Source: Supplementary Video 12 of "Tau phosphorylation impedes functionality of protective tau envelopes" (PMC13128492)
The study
Tau is a microtubule-associated protein that can bind microtubules as single molecules or cooperatively, in cohesive layers called envelopes. The authors ask how phosphorylation of tau affects these binding modes, using purified proteins and living cells.

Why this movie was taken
It is one of three matching movies (full-length tau, N-terminally truncated tau, and tau with Cdk5/p25) in which the tau–microtubule interaction is perturbed by raising the pH of the medium. Here, IMCD-3 cells expressing mScarlet–tubulin also overexpress GFP–tau together with the kinase Cdk5 and its activator p25, to increase tau phosphorylation. Left panel: GFP–tau. Right panel: mScarlet–tubulin, same field, showing microtubules. Both are greyscale. Live TIRF imaging at 37 °C, one frame every 20 s. The printed clock runs from -1.00 to 9.00 min; at 0 min the regular medium is replaced by medium adjusted to pH 8.4. Scale bar 5 µm.

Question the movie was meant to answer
What happens, if anything, to the amount and distribution of tau signal along microtubules after the medium change, and how does the tubulin signal compare?

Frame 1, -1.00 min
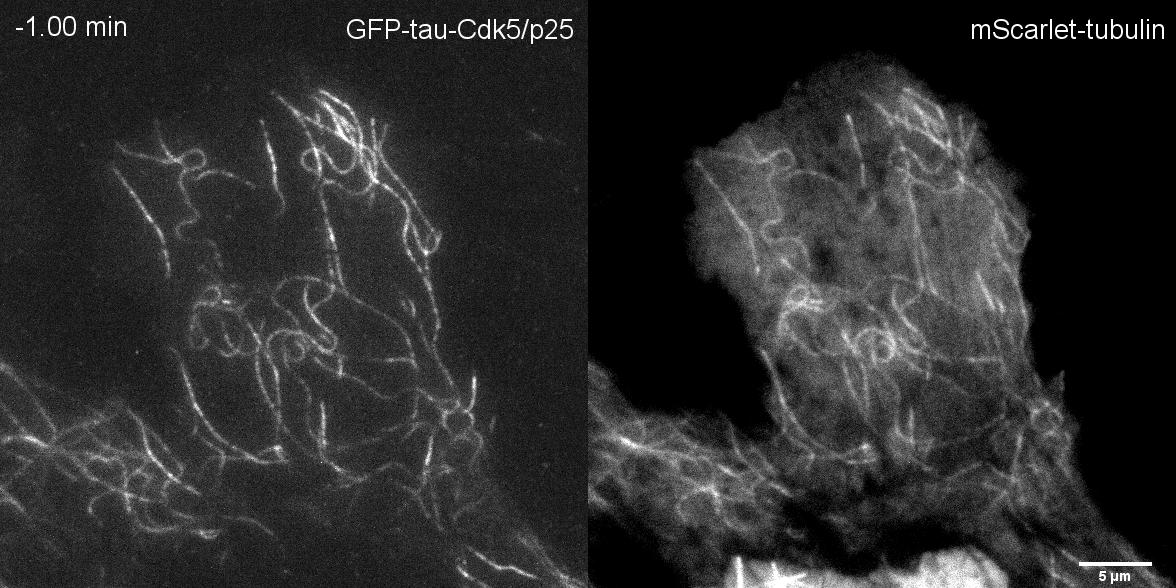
Tau in these kidney epithelial cells is still attached to microtubules, even with Cdk5/p25 co-expressed to phosphorylate it. GFP–tau traces filaments well above a dim cytoplasm, and most have a counterpart in the mScarlet–tubulin panel. Tubulin, in contrast, also fills the flat lamella diffusely, consistent with a large unpolymerised pool alongside the polymer.

Tau's positively charged proline-rich and repeat regions bind the acidic microtubule surface. Molecules can bind and leave individually or assemble into cohesive envelopes. Cdk5, activated by p25, phosphorylates serines and threonines followed by proline, adding negative charge that could weaken either mode. The alkaline medium will probably raise cytoplasmic pH and reduce tau's affinity by altering charge, so the challenge tests how firmly this tau is held. Tubulin shows whether any tau loss precedes or merely follows microtubule loss.

At this baseline, a minute before exchange, the microtubules are sparse, and many bend into loops and tight curls, perhaps reflecting stabilisation by overexpressed tau and motor-driven buckling. Tau is uneven along them, with brighter stretches beside dimmer ones. These could be envelope patches, but overlapping microtubules or differences in depth within the TIRF field could look the same, and one frame cannot reveal binding mode or phosphorylation level.

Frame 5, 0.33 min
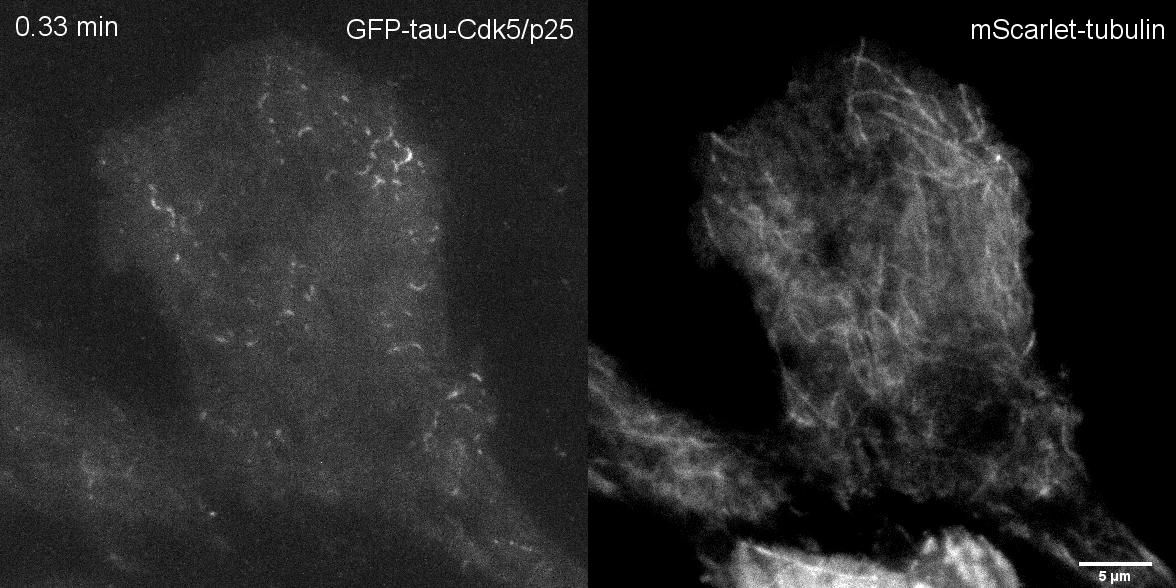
Tau lets go of most of the microtubule lattice within one 20 s interval of the switch to pH 8.4. Up to 0 min it stayed on microtubules that were shifting and bending. By 0.33 min roughly 80–90% of the filament-bound signal has gone, while the cytoplasmic haze of GFP–tau rises by more than half and reveals the cell outline. The cell's total tau signal barely changes, so tau has been released rather than destroyed or bleached.

The cell shifts by about 1 µm during the exchange. Allowing for that, some tubulin filaments that are now bare can be recognised as ones that carried tau at 0 min, so those microtubules outlast their tau. Others cannot be matched and may have moved, depolymerised or left the TIRF field. Tubulin also dims, but its haze was already falling before the exchange, so a change in focus or coverslip contact is likelier than polymerisation of free tubulin.

The remaining tau sits in short, sharply bounded arcs, many curved. They could be envelope remnants held by tau–tau contacts, or tau retained on bent lattice. Alkalinity probably weakens tau's charge-based binding, but this movie alone cannot show what Cdk5/p25 contributes.

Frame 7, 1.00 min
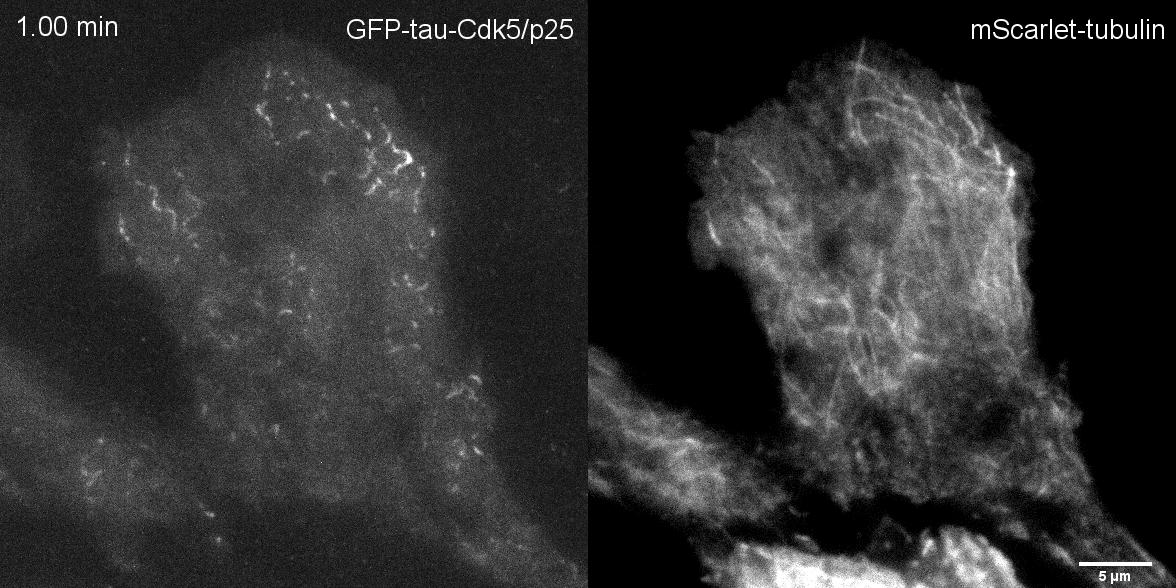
Tau's release has stopped short of completion, and a small fraction is now gaining ground on the lattice. The patches left after the initial loss mostly keep their positions through 0.67 min, so they are held far more firmly than the tau that left within 20 s. By 1.00 min patches along the upper and side margins are brighter and more numerous, some lining up like beads on one microtubule, while long stretches of tubulin-labelled filament between them stay almost bare.

Such sharp coexistence fits cooperative retention, with free tau probably rejoining existing patches, perhaps as the cell begins to buffer its pH. Curvature or local lattice state could also select these sites.

Tubulin brightens too, in filaments and haze, and tau's haze and total signal rise with it, so closer contact with the coverslip or a focal change probably contributes; at the left margin, a tau patch appears with a newly bright tubulin segment. Microtubules persist, so they are not limiting tau binding.

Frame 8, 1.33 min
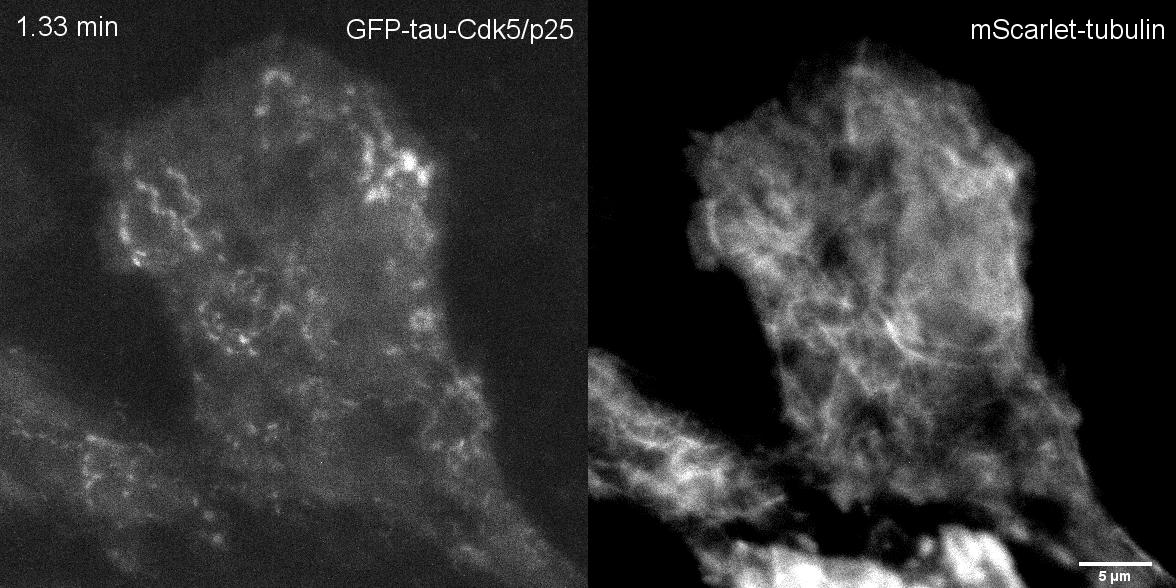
Tau appears to accumulate further on selected stretches of microtubule, while much of the network stays nearly bare. At the left margin, separate patches now form longer, wavy runs. Clusters and partial rings have appeared or strengthened in the cell's middle and in the neighbouring cell, so the recovery is not confined to one edge.

Tubulin shows a bright, curved bundle below the broad, smooth central region with no comparably continuous tau signal, so available polymer alone still does not set where tau binds. Released tau is probably rejoining or extending retained patches as pH partly recovers, which would suit cooperative assembly, but local curvature or lattice state could also select these sites.

Both proteins blur abruptly in this interval, the mark of a focal shift. The amount of bound tau therefore cannot be judged here: wider spots need not mean larger patches, some "new" ones may have been deeper, the beaded row beneath the upper margin may only look weaker, and fewer sharp tubulin filaments do not establish depolymerisation.

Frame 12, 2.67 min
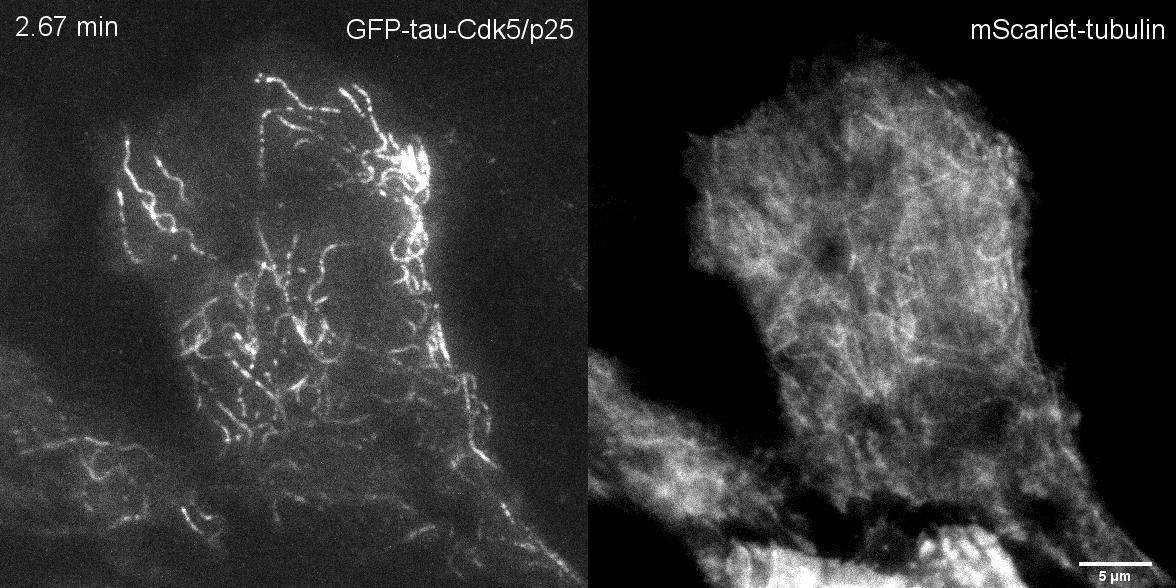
Tau is now reloading onto microtubules from the released pool, although the medium has not been changed back. Both proteins are sharp again by 1.67 min, so the jump just before that is largely refocusing, but tau keeps spreading afterwards: in the main cell the filament-bound signal is close to its pre-exchange level at 1.67 min and about a third above it at 2.67 min. Beneath the upper margin, separate tau spots join into a nearly continuous arch, while coated loops along one side and filaments in the cell's middle lengthen and multiply. The cytoplasmic haze dims only slightly as bound tau brightens, consistent with partial recapture of free tau.

Filling gaps between patches suits cooperative envelope growth, whereas independent binding should brighten the lattice more evenly. Tubulin still shows many filaments without matching tau, so recovery remains selective, but nearly straight microtubules are also coated, weakening curvature as the sole selector. The cell has probably begun correcting its internal pH, restoring tau's affinity. Cdk5/p25 co-expression does not prevent rebinding, though tau's phosphorylation level is unknown.

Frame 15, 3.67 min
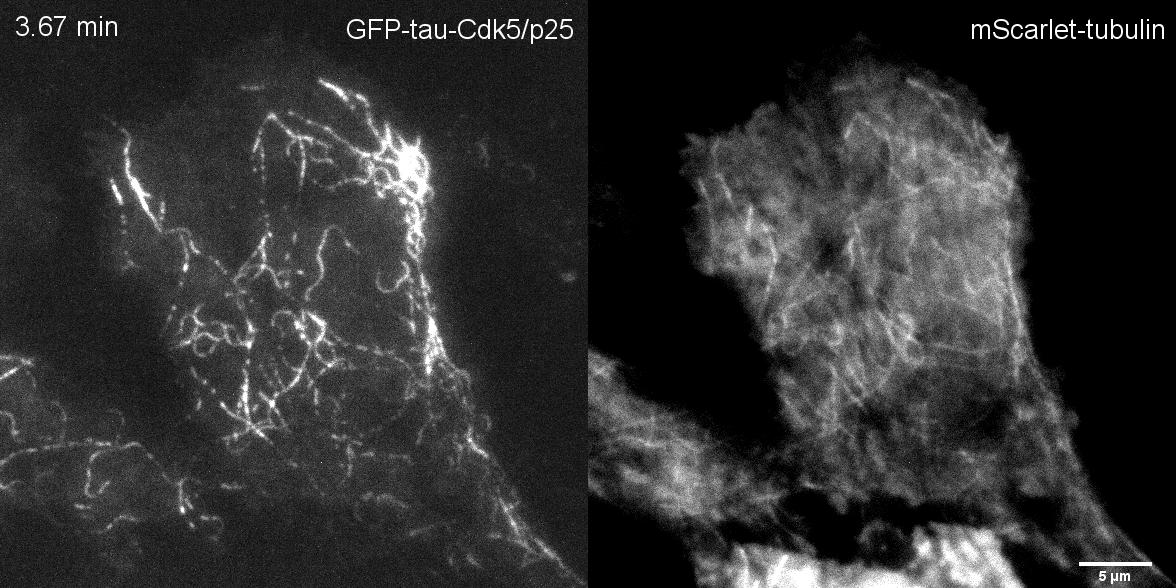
Tau's net gain pauses, even as new stretches of the network become coated and the microtubules keep moving. From 2.67 to 3.33 min the filament-bound signal in the main cell holds steady; it steps up only in the last 20 s, when both proteins sharpen and their haze falls together, so much of that step is probably optical. Meanwhile a faint, beaded line forms along a nearly straight microtubule between the upper arch and the cell's middle. Similar dotted coats link the middle to the side margin and extend in the neighbouring cell. Tau therefore seems to settle at several points along one microtubule, not only to spread from the brightest retained patches, suiting many small cooperative assemblies or single-molecule binding on uneven lattice.

The tau-coated polymer remains flexible: a loop near the left margin tightens and then straightens, and the lower part of the chain of loops on the opposite side opens into straighter strands, probably through motor or cortical forces. A short strand beside that left loop and a wavy one at the upper margin largely vanish, through tau release, microtubule loss or movement out of the TIRF field. Tubulin filaments stand out more clearly, some matching tau at the arch, giving no sign of general depolymerisation.

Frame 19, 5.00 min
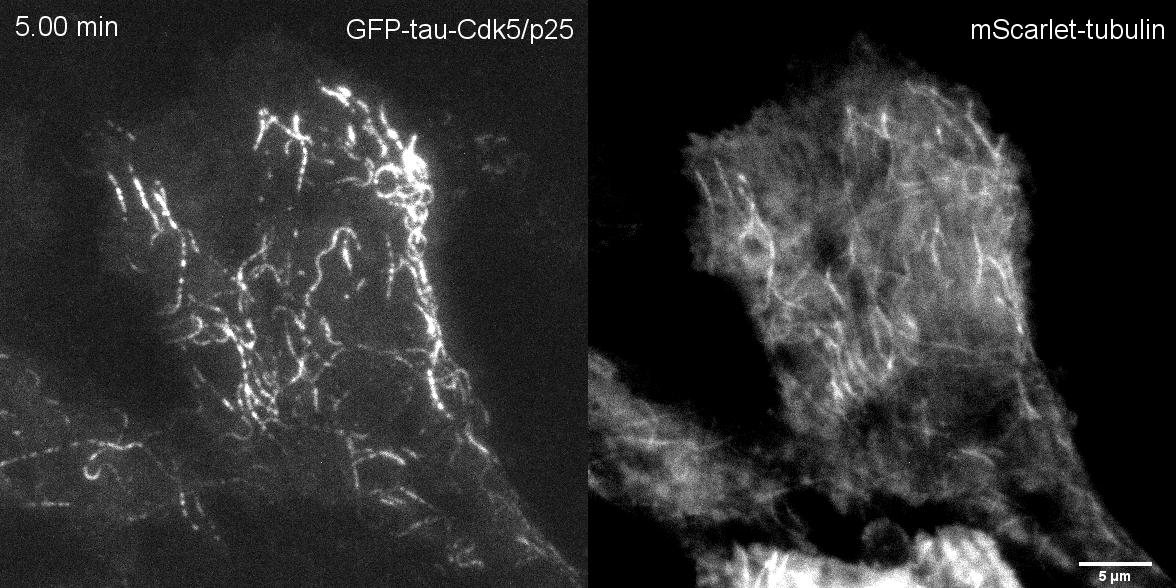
Tau still accumulates slowly in the main cell while it redistributes, as the coated microtubules rearrange and coverage breaks up in places. Filament-bound signal rises by roughly another 15% from 3.67 min, to well above its pre-exchange level, whereas in the neighbouring cell it begins to fall after 4.33 min. Strands joining the upper arch to the dense marginal cluster thin from 4.33 min and are largely interrupted by 5.00 min, so the earlier gap-filling was not lasting there. Meanwhile the wavy central filament keeps its coat and brightens, and many loops in the lower middle give way to a sheaf of roughly parallel strands.

Tubulin now matches tau more closely: bright filaments mark that sheaf, the parallel strands near the left margin, and short segments newly appearing inside the opposite margin. Tau and polymer are therefore moving together, probably under motor or cortical forces. The short segments could be microtubule fragments, or parts of longer microtubules bending into the TIRF field; tau-induced bundling is also possible in the sheaf.

Fading strands may reflect tau detachment, local depolymerisation or movement away from the coverslip. The remaining bright, bounded stretches still suit cooperative binding but do not prove it.

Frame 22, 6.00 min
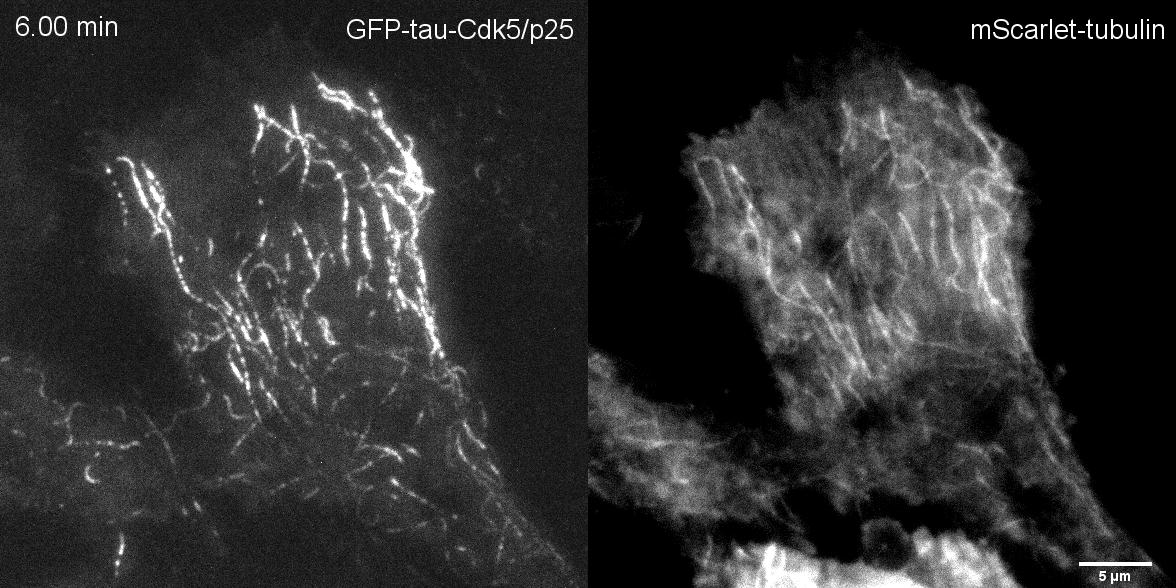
The tau-bearing microtubules in the main cell are straightening and aligning, tau largely travels with them, and bound tau rises to about twice its pre-exchange signal. Between 5.33 and 6.00 min, the tangled loops inside the margin below the bright cluster open into long, parallel strands, and the left marginal bundle becomes joined to the lower sheaf by one smooth, coated filament. Tubulin resolves many of the same strands, so tau is marking real polymer. Motors or flow of the cortex could pull buckled microtubules straight; tau spacing or bundling may help hold them parallel.

The short tubulin segments I called possible fragments now sit among long filaments, favouring microtubules entering the TIRF field or elongating. Several micrometres appear within 20 s, so repositioning probably contributes.

Tau remains beaded even on straight filaments, further weakening curvature as its main selector and suiting many separate patches, though not proving envelopes. The neighbouring cell goes the other way: part of a long tau-coated line loses its coat while tubulin still marks the same path, which favours tau release over loss of the polymer, and a hooked strand shortens to an arc.

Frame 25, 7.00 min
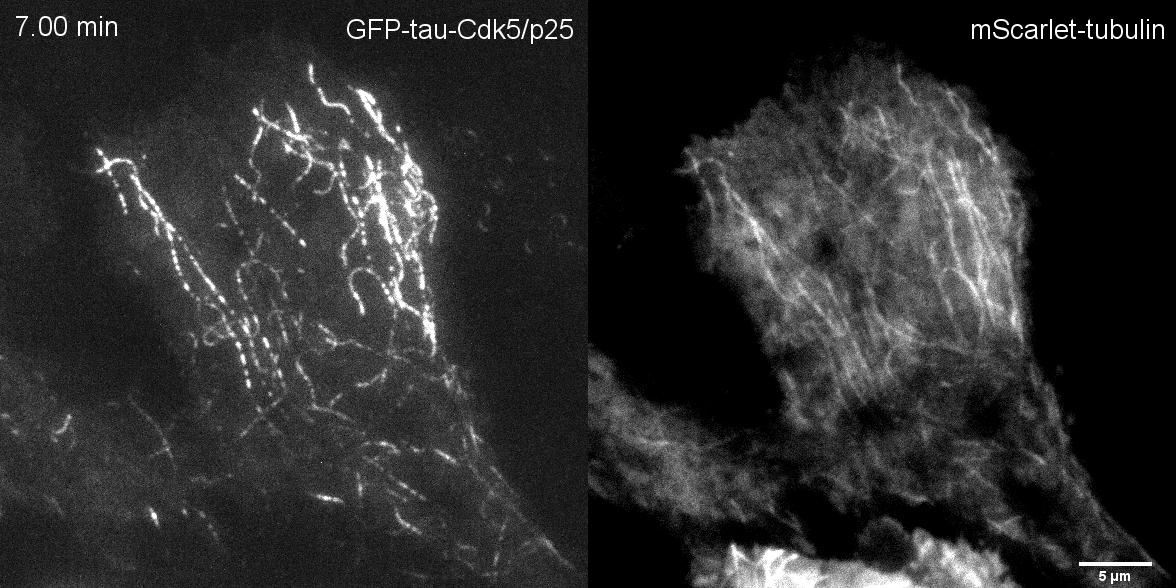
Tau has settled into a stable, patchy occupancy in the main cell: net reloading has levelled off, with bound signal within a few per cent of its 6.00 min level, while the microtubules beneath it keep moving. Most rearrangement comes in the first 20 s, which also brings a small optical step, then the network quietens. On the two long strands running from the left margin into the lower sheaf, many tau beads and gaps keep their order from 6.67 to 7.00 min, while tubulin is more continuous along the same path. The gaps are therefore probably bare or sparsely coated lattice rather than breaks. Such persistent patches suit cooperative assemblies, though individual tau molecules could still exchange within them.

Straightening does not last everywhere: inside the opposite margin, the parallel tau-coated strands partly give way to coils and a hook by 6.33 min, with tubulin tracing part of the hook. Motor or cortical forces probably buckle some microtubules while pulling others taut. The lower sheaf loses strands. In the neighbouring cell the rest of the long tau coat disappears within a minute, yet a dimmer tubulin line still marks its path, so tau has probably let go of a microtubule, or bundle, that is still there.

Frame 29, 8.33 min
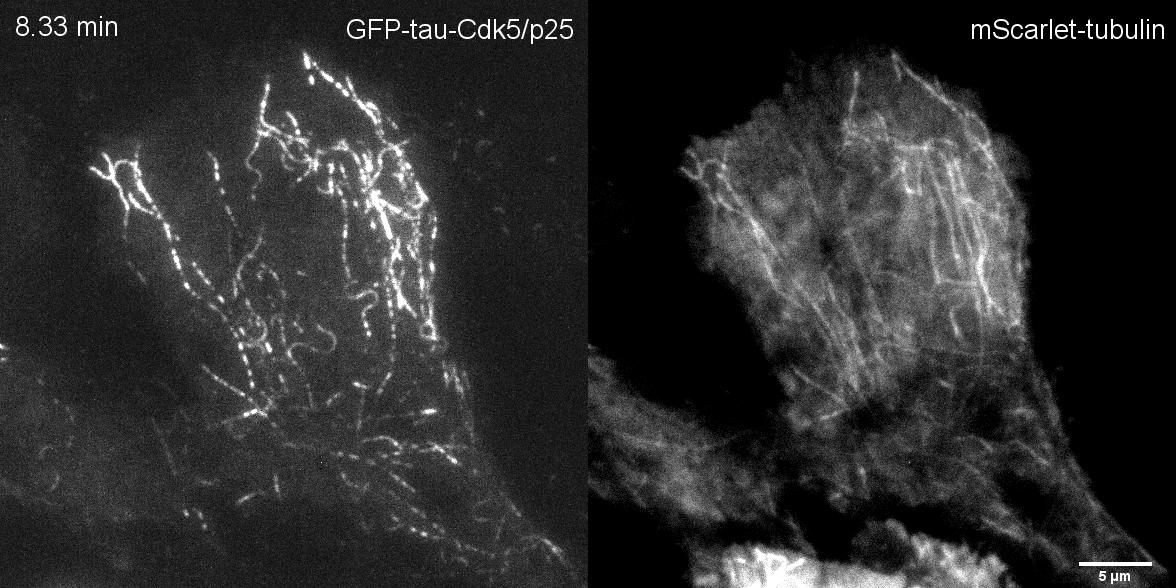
Tau's patchy occupancy holds in the main cell, and most of what now changes is the microtubules carrying it. On the left marginal strands, beads and gaps persist. On one strand, the tau beads along an upper stretch fade by about half in the last 20 s while tubulin there changes much less, so tau release probably contributes more than loss of the microtubule. Elsewhere tau neither fills most gaps nor detaches broadly, supporting a new balance between binding and release; the neighbouring cell keeps losing its remaining coated filaments.

Two tau-coated microtubules at the upper margin lengthen steadily. One follows the cell edge to its upper tip, advancing about 3.6 µm in 80 s, while another extends about 1.8 µm outward from a junction beside it. Tubulin traces both, so polymer advances with tau. Tau already marks the new stretches, which suggests sliding with an attached coat, or growth followed by binding within 20 s.

The neighbouring wavy strand meanwhile shortens progressively from its inner end, and its tubulin shortens with it, consistent with local depolymerisation. Inside the opposite margin, a hook becomes an S and then tightens, so buckling continues, probably under motor or cortical forces.

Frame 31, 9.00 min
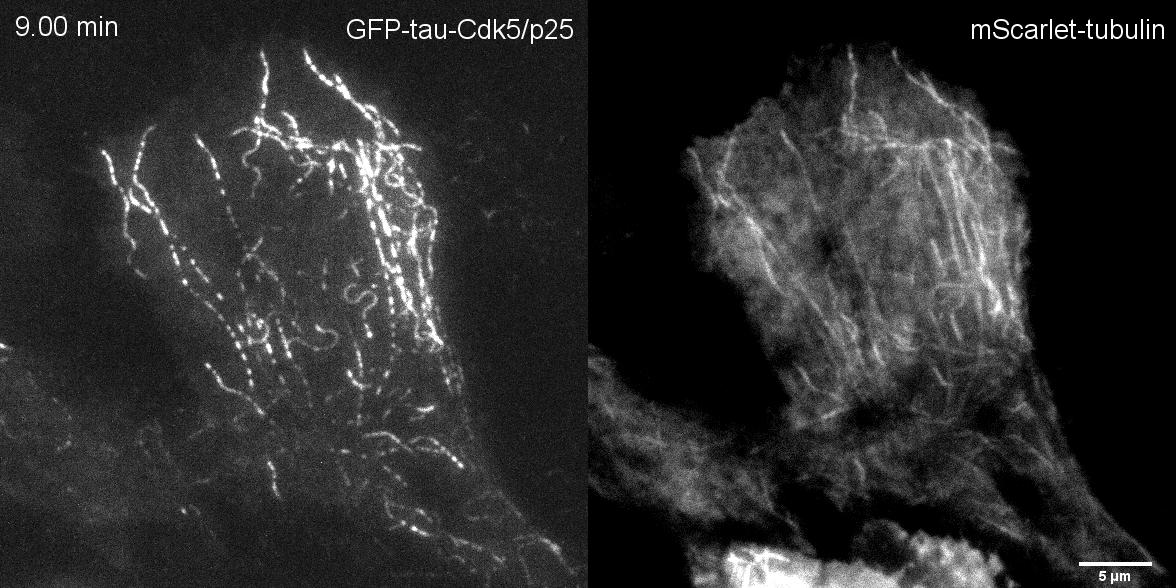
Tau ends the movie in patchy binding while the microtubules keep reshaping beneath it. The arch joining two left marginal strands opens, and both straighten outward. On the strand just inside them, the thinned upper stretch stays thin at 8.67 min and regains tau beads by 9.00 min, with tubulin present throughout. Tau therefore probably leaves and rejoins the same lattice within tens of seconds, although small changes in depth could contribute.

The strand rising from the upper junction advances another 2 µm in 40 s, with tubulin reaching the same tip. Its neighbour at the cell edge advances little further, but its coat now runs on into the remnant of the wavy strand. A coated branch also extends sideways from that junction. Growth with rapid tau binding, or motor-driven sliding, could explain the advances. Inside the opposite margin, a hook partly fades and reappears as an S, consistent with renewed buckling and changing depth.

Alkaline medium thus triggered fast but incomplete tau release, then selective recovery without wholesale microtubule loss. Persistent beads suit cooperative binding without proving envelopes. Restored cytoplasmic pH remains an inference, and this movie alone does not isolate Cdk5/p25's contribution.

